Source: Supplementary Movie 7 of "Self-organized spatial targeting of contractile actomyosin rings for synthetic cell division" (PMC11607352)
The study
The authors enclose two purified protein systems in giant unilamellar vesicles (cell-free lipid containers): actin bundles with the crosslinker fascin and the motor myosin II, and the bacterial proteins MinD and MinE, which use ATP to cycle on and off membranes. They film how these systems and the membrane behave together.

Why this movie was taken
It belongs to the experiments with phase-separated vesicles, whose ternary lipid mix separates into liquid-ordered and liquid-disordered domains; biotinylated lipid was included so biotinylated actin can be anchored through neutravidin. The matching figure gives 2.4 µM actin, 0.6 µM fascin, 0.05 µM myosin II, 20 g/L Ficoll70, 3 µM MinD, 3 µM MinE and 5 mM ATP. Panels, left to right: EGFP-MinD (green), ATTO647-actin (magenta), merge, brightfield. Panels are unlabelled; colours follow the paper. Fluorescence is confocal, probably a z-projection. Domains have no separate panel. 80 frames; clock (hh:mm:ss) from 0 to about 22 min, averaging roughly 17 s per frame. Scale bar 10 µm.

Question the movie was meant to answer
How do the MinD signal, the actin bundles and the vesicle outline behave over time in a phase-separated vesicle?

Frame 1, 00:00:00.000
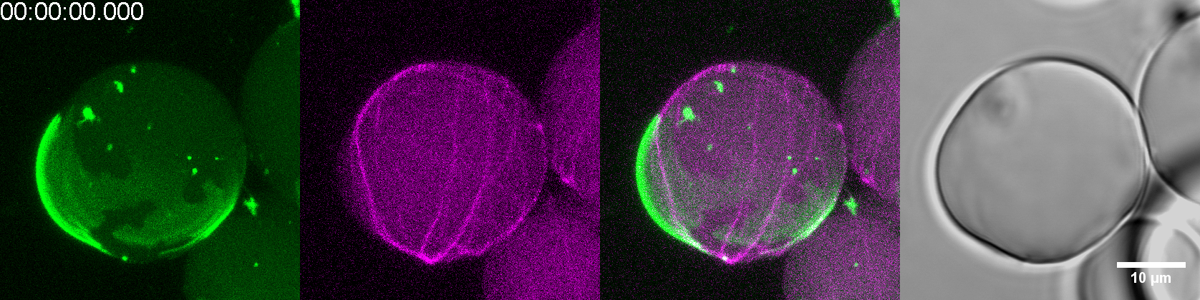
The system is a giant lipid vesicle, about 30 µm across, holding two ATP-driven protein machineries. Fascin ties actin filaments into stiff bundles, myosin II can slide and contract them, and neutravidin links biotinylated actin to biotinylated lipid. In known Min cycling, MinD-ATP inserts a short amphipathic helix into the membrane and recruits MinE, which triggers hydrolysis and release; repeated cycles produce waves or oscillations. In other membranes MinD favours fluid, liquid-disordered lipid, so the movie tests how domains steer MinD and how Min cycling and actin together act on the membrane.

MinD is already unevenly bound: it is dense on a cap along one flank, weaker along the lower opposite side, and sparse over the upper half. Sharp-edged patches that lack MinD are probably liquid-ordered domains, although a Min wave front could also leave bare membrane. The small bright MinD clumps are probably aggregates.

Actin bundles run like meridians and converge at the lower pole, where the outline is slightly pointed, consistent with anchored bundles under tension. Beside the MinD-rich cap, one bundle cuts inside the contour and the membrane bulges about 2 µm beyond it. Whether myosin, bundle stiffness or the domain boundary shapes this bulge cannot be judged from one frame.

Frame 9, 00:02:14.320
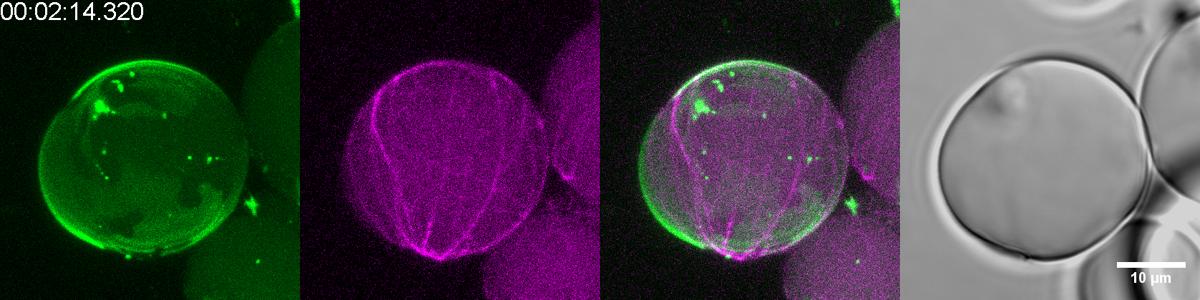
MinD has switched sites, and the flank bulge is collapsing as it leaves. The flank cap stayed dense for at least 84 s, then by 1:57 it had dimmed as MinD appeared along the previously bare upper membrane, where it strengthened further by 2:14. A long hold followed by handover within about 33 s fits a Min oscillation: MinE probably drove MinD off the flank, and MinD recharged with ATP rebound where MinE was low.

Much of the upper half was therefore in a MinD-poor phase but could bind MinD. The large rounded patch nearby stayed dark while newly bound MinD outlined its upper edge, and the lower patches also persisted, strengthening the case for liquid-ordered domains.

While MinD held the flank, the flank bundle moved inward and kinked near its upper end, and the membrane outside it rose from about 1.8 to 2.5 µm beyond the circle of the rest of the vesicle. Slow actin rearrangement or myosin pulling could have squeezed it out. The bulge began to shrink with the first loss of flank MinD at 1:40 and was about half as high by 2:14. Growth under bound MinD and collapse on release suggest that MinD helps push or soften this patch between bundles, but one switch cannot establish cause.

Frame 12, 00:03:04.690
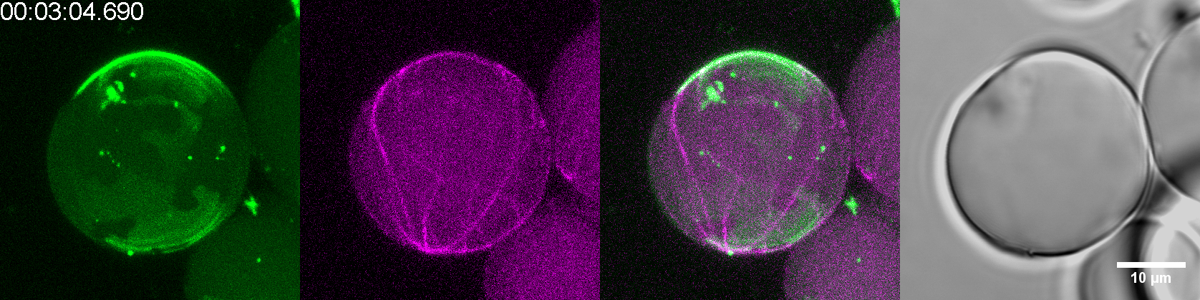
MinD has finished leaving the flank, which was only faintly labelled by 2:31 and nearly bare by 2:48, while the cap over the top grew denser and is still holding at 3:04. This looks like the second half of the oscillation: MinE probably stripped the flank, and recharged MinD accumulated on the cap. The lower membrane opposite the flank stayed bound throughout, so this is not a simple two-pole exchange.

Around the large rounded patch, MinD faded from the rim nearest the flank and appeared on the far side as a brightening wedge, while the interior stayed dark. MinD is therefore redistributing through membrane around a lasting domain, probably liquid-ordered.

The outward shape has moved with MinD. The flank draws in by about 1.7 µm, whereas the top rises by about 1.5 µm and becomes a shallow dome, slightly more curved than the rest of the vesicle, with a faint notch at its edge. The lower pole also rises by nearly 1 µm, so more than half of the top's rise is the whole vesicle shifting. Actin bundles keep their arrangement and lower convergence. MinD-induced curvature or tension could explain this, but rotation or relaxing actin tension could contribute.

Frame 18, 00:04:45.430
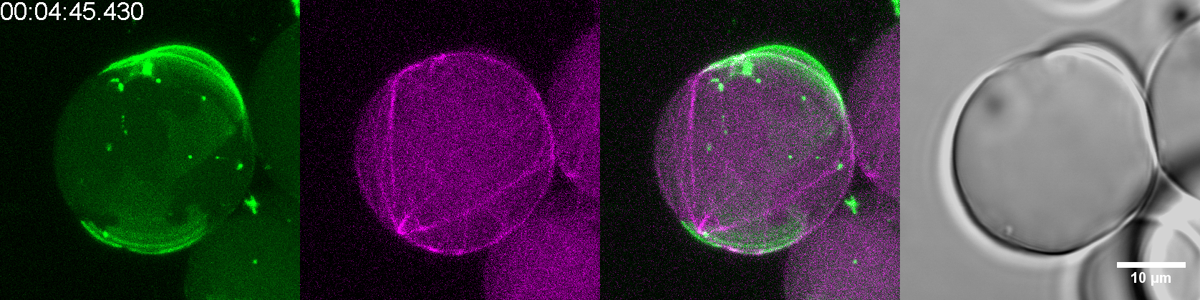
After more than a minute of little shape change, the shallow dome under the MinD cap swells outward while the vesicle turns. From 3:04 to 4:11 the cap stayed dense and crept toward one shoulder, as MinD filled in the sharp-edged wedge beside the dark patch. Then, within about 34 s, MinD-rich membrane rose up to about 1.5 µm off the former contour at that shoulder, leaving a notch at the cap's edge and a second outline in brightfield.

The MinD clumps, dark patches and actin convergence point swung the same way together, so the apparent cap migration is partly rotation, not just Min exchange, and some of the bulge may have turned into profile. Actin stayed mostly inside the bulge, which formed between the outer ends of two bundles, as with the earlier flank bulge. MinD probably bends or expands the membrane where anchored bundles do not restrain it, though myosin pulling could release the shape too. Because the cap was dense about two minutes before this fast rise, bound MinD alone did not trigger it.

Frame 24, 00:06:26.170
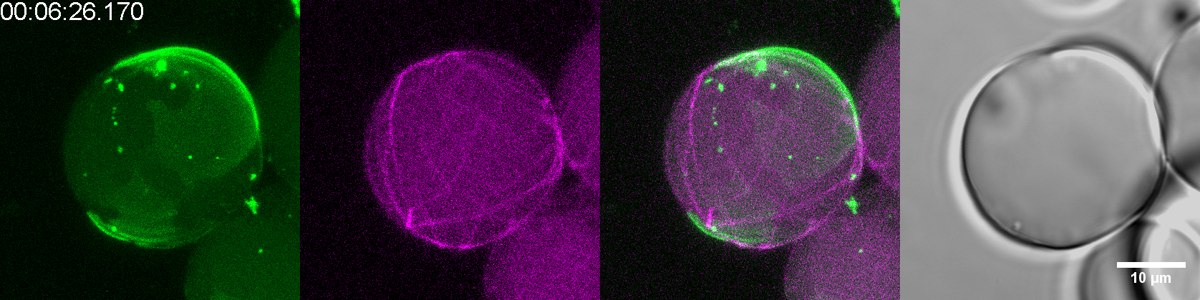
The MinD-covered bulge has relaxed into a broader, lower swelling. The gap between its two outlines narrowed mostly within the first 34 s, and the remaining double contour then ran farther down the shoulder, where brightfield shows a similar crescent. Because MinD stayed dense throughout, its loss did not cause the relaxation. More likely, membrane area or tension redistributed along the shoulder, perhaps as the actin bundles shifted. A notch persists near the outer end of the long flank bundle, consistent with local anchoring.

The weaker MinD region facing us advanced toward the neighbouring vesicle while a dark inlet remained beside it. Two clumps near this inlet drew closer together, so the membrane is probably flowing or rearranging, not simply rotating rigidly. MinD also faded along part of the lower membrane, away from the actin convergence point.

The cap has now held for over four minutes, so the earlier handover does not establish a regular oscillation; MinD may be trapped or cycling locally.

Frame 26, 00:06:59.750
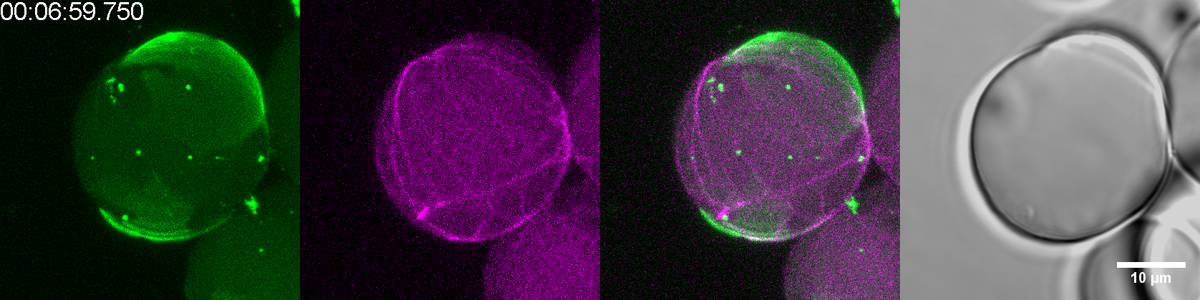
The MinD-covered cap is swelling outward again, so the earlier relaxation was a pause or partial retreat. Over 34 s the cap rises about 1 µm relative to the opposite pole while the vesicle's width barely changes. An inner contour separates beneath it in brightfield, and an actin arc follows a similar path from the notch to the contact shoulder. MinD-rich membrane therefore lies beyond an actin-lined boundary, strengthening the idea that bundles restrain the rim while free membrane bulges between them. Because MinD was already dense, new binding is an unlikely trigger; slow actin rearrangement, perhaps myosin-driven, or changing tension fits better.

The vesicle also shifts and rolls, carrying the large MinD clump onto the cap's rim and bringing the lower MinD patch, with its sharp edges, into fuller view. The patch's apparent growth is thus partly orientation. Several clumps stay fixed while others move with the vesicle, so some may be stuck to the glass or to adhered membrane, which weakens my earlier inference of membrane flow.

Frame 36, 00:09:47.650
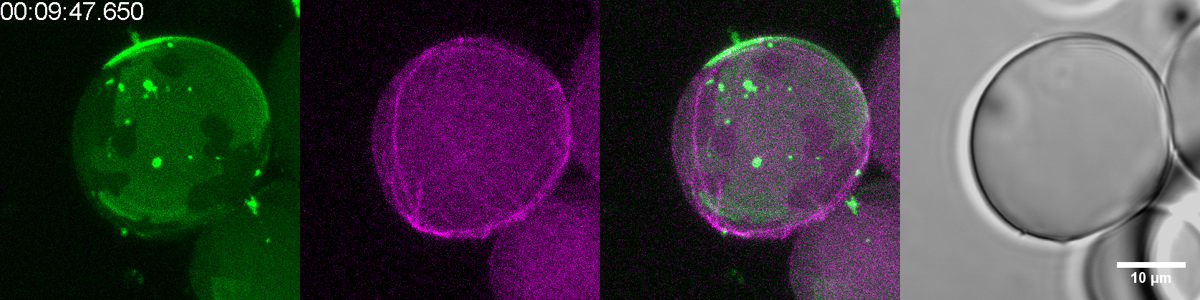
MinD releases from the shoulder it had held for minutes, and the bulge collapses with it. The swelling is tallest at 7:16, when shoulder MinD is already falling. By 7:33 most of that MinD has gone, and by 8:06 the vesicle is about 2 µm shorter along the bulge direction and its doubled outline has faded. The lower rim does the reverse: MinD there brightens to a peak near 7:33, then dims by 8:23 as MinD returns along the upper rim and spreads over the broad membrane. This back-and-forth exchange fits MinE-driven release and rebinding, so MinD was not permanently trapped as I suggested. Part of the cap beside the notch kept its MinD throughout.

The returning MinD now surrounds several rounded, persistently dark patches, strengthening their reading as liquid-ordered domains that exclude it. From 8:23 a MinD-coated knob about 1.5 µm wide also stands outside the remaining cap, perhaps a small bud or an attached vesicle.

The vesicle also rolls: upper clumps move down as lower clumps move up, as expected when near and far surfaces are projected together, so some redistribution is apparent. The diagonal bundle becomes indistinct and actin follows much of the rounded rim. Rebound MinD did not immediately recreate the bulge, so actin arrangement or available membrane area probably limits deformation.

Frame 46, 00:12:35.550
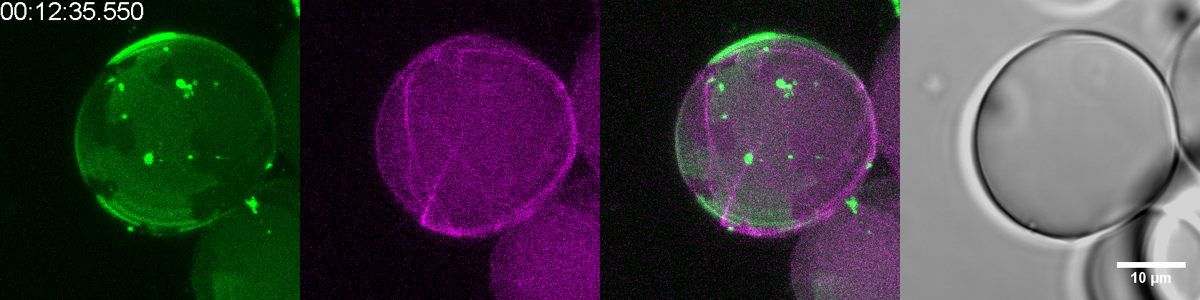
MinD slowly changes sites again, leaving the membrane beside the neighbouring vesicle while the far flank and lower rim gain it. The flank has been brightening since about 10:38 and the lower rim since about 11:45, whereas the broad coating facing the neighbour fades mostly from 11:45 to 12:35. The upper cap, which never lost its MinD beside the notch, brightens only slightly. MinE-driven release with rebinding elsewhere fits, but this exchange takes about two minutes, unlike the half-minute first handover. The rounded dark patch loses contrast because MinD leaves the membrane around it, so a dark area need not be an excluding domain. Other sharp-edged patches persist.

The MinD-coated knob outside the cap looks hollow at 10:38, like a small bud or vesicle, and has gone by 11:11; it may have flattened, detached or turned from view.

Actin bundles sharpen at the lower convergence point: the flank bundle straightens and a diagonal one reappears by 12:35, perhaps through myosin pulling, or by turning into better view. Clumps on opposite surfaces rock partly back and forth, showing that the vesicle keeps rolling.

The thickened MinD cap extends slightly beyond the actin arc, but brightfield stays nearly round. Dense MinD and visible bundles have not yet rebuilt the large bulge, so membrane slack or anchoring geometry may be limiting.

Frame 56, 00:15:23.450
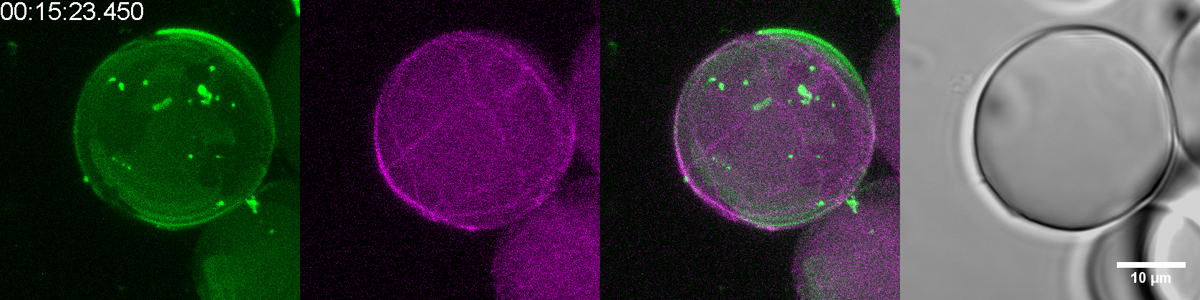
The vesicle turns as a unit, carrying a MinD cap that stays densely bound. The cap passes over the top to the shoulder nearest the neighbour, while the actin convergence point and a rim clump below climb the opposite flank in the same rotational sense. Turning is gradual until 13:59 and largest by 14:33, so the cap's travel is mostly rotation, not a Min wave. The cap keeps abrupt ends through 14:49, suggesting that a domain boundary confines MinD. By 15:23 it looks broader and softer, which could be local exchange or tilt.

Clumps on opposite surfaces move up and down by several micrometres, confirming a roll, while a few stay put and are probably stuck to the glass. One clump, at the inner end of the bundle leaving the convergence point, stretches along that bundle from about 2 to 4 µm by 13:59 while narrowing slightly. It is probably attached to actin that pulls or shears it, though tilt could contribute.

The flank bundle is lost from view and a long diagonal one spans the interior, so the bundle sharpening I noted earlier was probably reorientation, not myosin contraction. MinD's cap stands only slightly proud, with a faint inner contour in brightfield; the large bulge has not returned.

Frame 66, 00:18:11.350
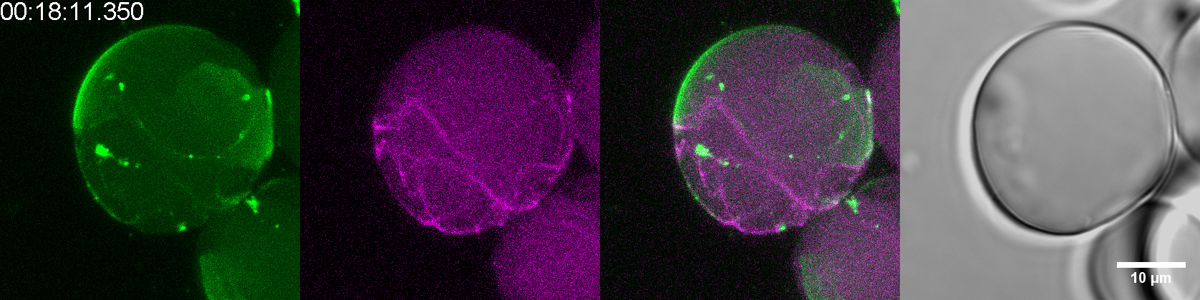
A large MinD-covered dome rises again, then relaxes before MinD leaves its top. As the vesicle rolls, the dense cap swells from about 1 µm beyond the body circle at 15:40 to nearly 3 µm by 16:30, at least as high as the first flank bulge. It is rounder than the body, almost free of bundles, and framed by a long bundle that meets the outline at a notch. This supports MinD-rich membrane bulging through a gap between anchored bundles. The roll carries clumps more than 10 µm across the surface, so part of the dome is turning into profile.

Between 16:47 and 17:04 the outline rounds sharply although the main clump moves only about 1 µm and the cap stays dense. The framing bundle kinks and MinD-coated membrane spreads past its rim end, widening the dome's base. The restraint has probably shifted or yielded, by actin sliding, myosin pulling or membrane tension.

Only afterwards does MinD leave the apex, with a gap at 17:37 and most signal gone by 18:11 while the flank stays dense; MinE-driven release fits. A scalloped MinD edge near the neighbour appears as its surroundings dim, so it may be a Min front or a border that was hidden. From 17:37 a thin MinD line also curves across the middle.

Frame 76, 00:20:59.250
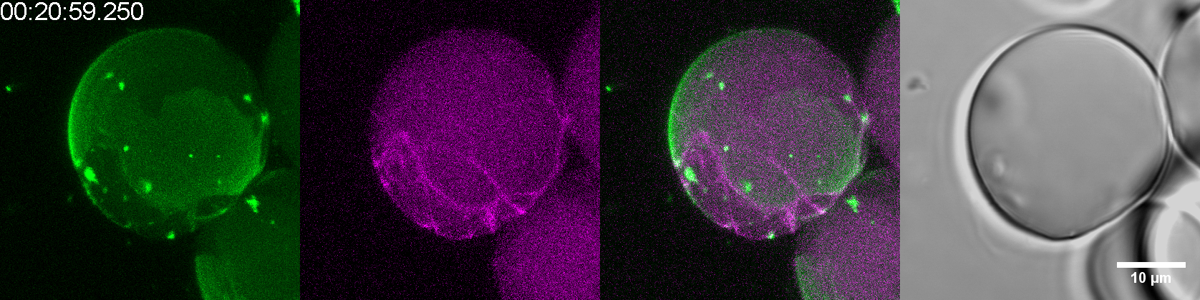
MinD settles into a nearly stationary pattern once the vesicle's renewed roll slows. Between 18:11 and 19:35 the large clump, actin bundles and lower end of the flank cap all move downward, while the MinD-coated membrane facing the neighbour spreads across the middle, partly through turning and probably partly through rebinding. Its scalloped upper edge keeps its shape, moves with the roll and then hardly shifts from 19:35 to 20:59, so a travelling Min front is unlikely. A lipid-domain border could hold it, but the dim upper membrane was densely coated shortly before, so a phase that always excludes MinD cannot be the whole explanation; a frozen Min pattern is also possible.

The thin MinD line brightens by 18:44, is a straight line of about 9 µm by 19:01, shortens to 5–6 µm within 17 s, and by 19:35 is a hooked spot that compacts. No actin bundle matches it. A stretched MinD-coated tubule or fold that lost one attachment and recoiled would behave this way, though a shifting domain boundary is possible.

Actin stays concentrated in the lower, partly MinD-poor membrane. Its main bundle bends into a loop, perhaps partly through turning. The vesicle remains round despite its MinD cap, so bound MinD alone does not sustain a bulge.

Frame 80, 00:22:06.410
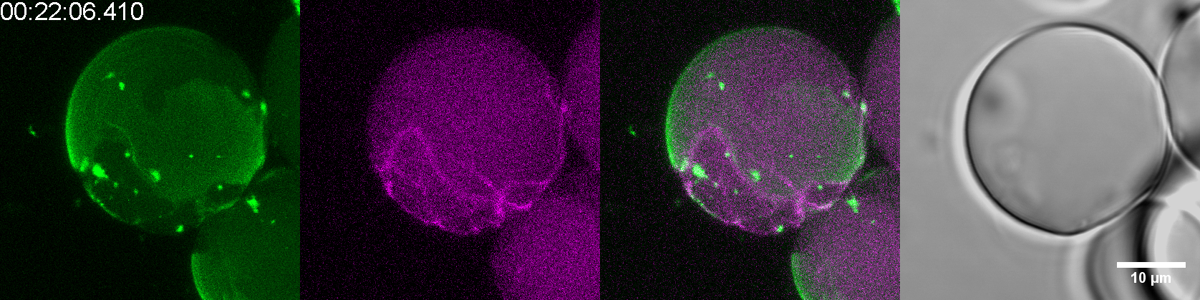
MinD keeps its near-stationary pattern: the flank cap and the scalloped coating facing the neighbour hold their borders for another minute. This further supports confinement by lipid domains, although local MinD turnover could continue unseen.

The clearest change is local. A faint MinD edge beside the MinD-poor flank patch sharpens by 21:32 into a thin line that persists and reaches past the patch's top. Unlike the earlier arc, it runs closely along the looped actin bundle. The anchored bundle may pinch or fold the membrane there, stacking MinD-coated bilayer, or may lie along a domain border; signal bleed-through is less likely because other bundles lack such a line.

The large clump and the lower-pole clump shift about 1 µm in a similar direction, mostly by 21:32, so a slight roll contributes. Meanwhile the actin loop becomes more distinct and the diagonal bundle fainter, perhaps through turning or slow rearrangement. The outline stays round, so actin and MinD remain patterned together without rebuilding the bulge.

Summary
The lipid vesicle carries two ATP-driven systems: MinD binds the membrane until MinE triggers its release, while fascin-bundled, lipid-anchored actin can be pulled by myosin. MinD began as a cap on a flank bulge outside a bundle. That bulge grew to about 2.5 µm by 1:24, then collapsed as MinD moved to the top within about half a minute near 1:57. The new cap became a dome, rose about 1.5 µm more by 4:45, partly relaxed and was tallest at 6:59–7:16. It collapsed by 8:06 as MinD left the shoulder and the lower rim briefly gained it. MinD then coated broader membrane around persistent dark patches, and shifted slowly toward flank and lower rim by 12:35. From about 14:00 rolling carried much of the pattern. A third dome, almost free of bundles, stood nearly 3 µm high at 16:30; it rounded by 17:04, before MinD left its apex. MinD settled after 19:35 into nearly fixed territories. Actin went from long meridians meeting at one pole to a looped, kinked network in the lower, partly MinD-poor membrane. Myosin, slackening anchorage and turning could all contribute.

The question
The movie answers it largely as a description. MinD alternates between long holds and irregular handovers, fast (1:57) or gradual (10:38–12:35), apparently avoiding sharp-edged patches that are probably liquid-ordered domains (0:00, 9:47). All three large bulges were MinD-dense membrane framed by actin bundles (1:24, 7:16, 16:30). The first two collapsed as MinD left, the third while MinD was still dense and its framing bundle kinked. Dense caps also sit on nearly round membrane (12:35, 15:23), so bound MinD is not sufficient; free membrane between bundles is probably needed too. Phase separation may not be: Supplementary Movie 5, whose caption mentions no domains, shows similar MinD-coated blebs between bundles. Causes stay unproven: domains are not labelled, rolling mimics protein movement, and no vesicle lacking actin, myosin or MinE is shown.

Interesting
First, actin and MinD partly separate by the end. MinDE patterns can push lipid-anchored streptavidin into MinD-poor regions [PMC6158289], so Min proteins may have moved the actin anchors. Alternatively, anchors may choose a phase: on supported membranes, actin bound through DSPE-PEG-biotin aligned with ordered domains and through DOPE-biotin with disordered ones [PMC3957580]. I am moderately confident of the pattern, not the cause; a domain dye, anchors preferring each phase and a vesicle without MinE would test it.

Second, the third dome rounded within about 17 s while still MinD-dense. The bundle frame may have yielded, widening the dome's base. Confidence is moderate because little rolling occurred then; severing a framing bundle by laser, with area and volume measured in 3D, would test it.

Third, thin MinD-rich lines appear: one shortens into a hooked spot (18:44–19:35), and another follows an actin loop (21:32–22:06). They could be tubules, folds or domain borders. MinD lines also run along bundles in Supplementary Movie 5, which favours an actin-linked origin for the second. Confidence is low; a membrane dye with fast, high-resolution stacks would show whether the bilayer is doubled there.

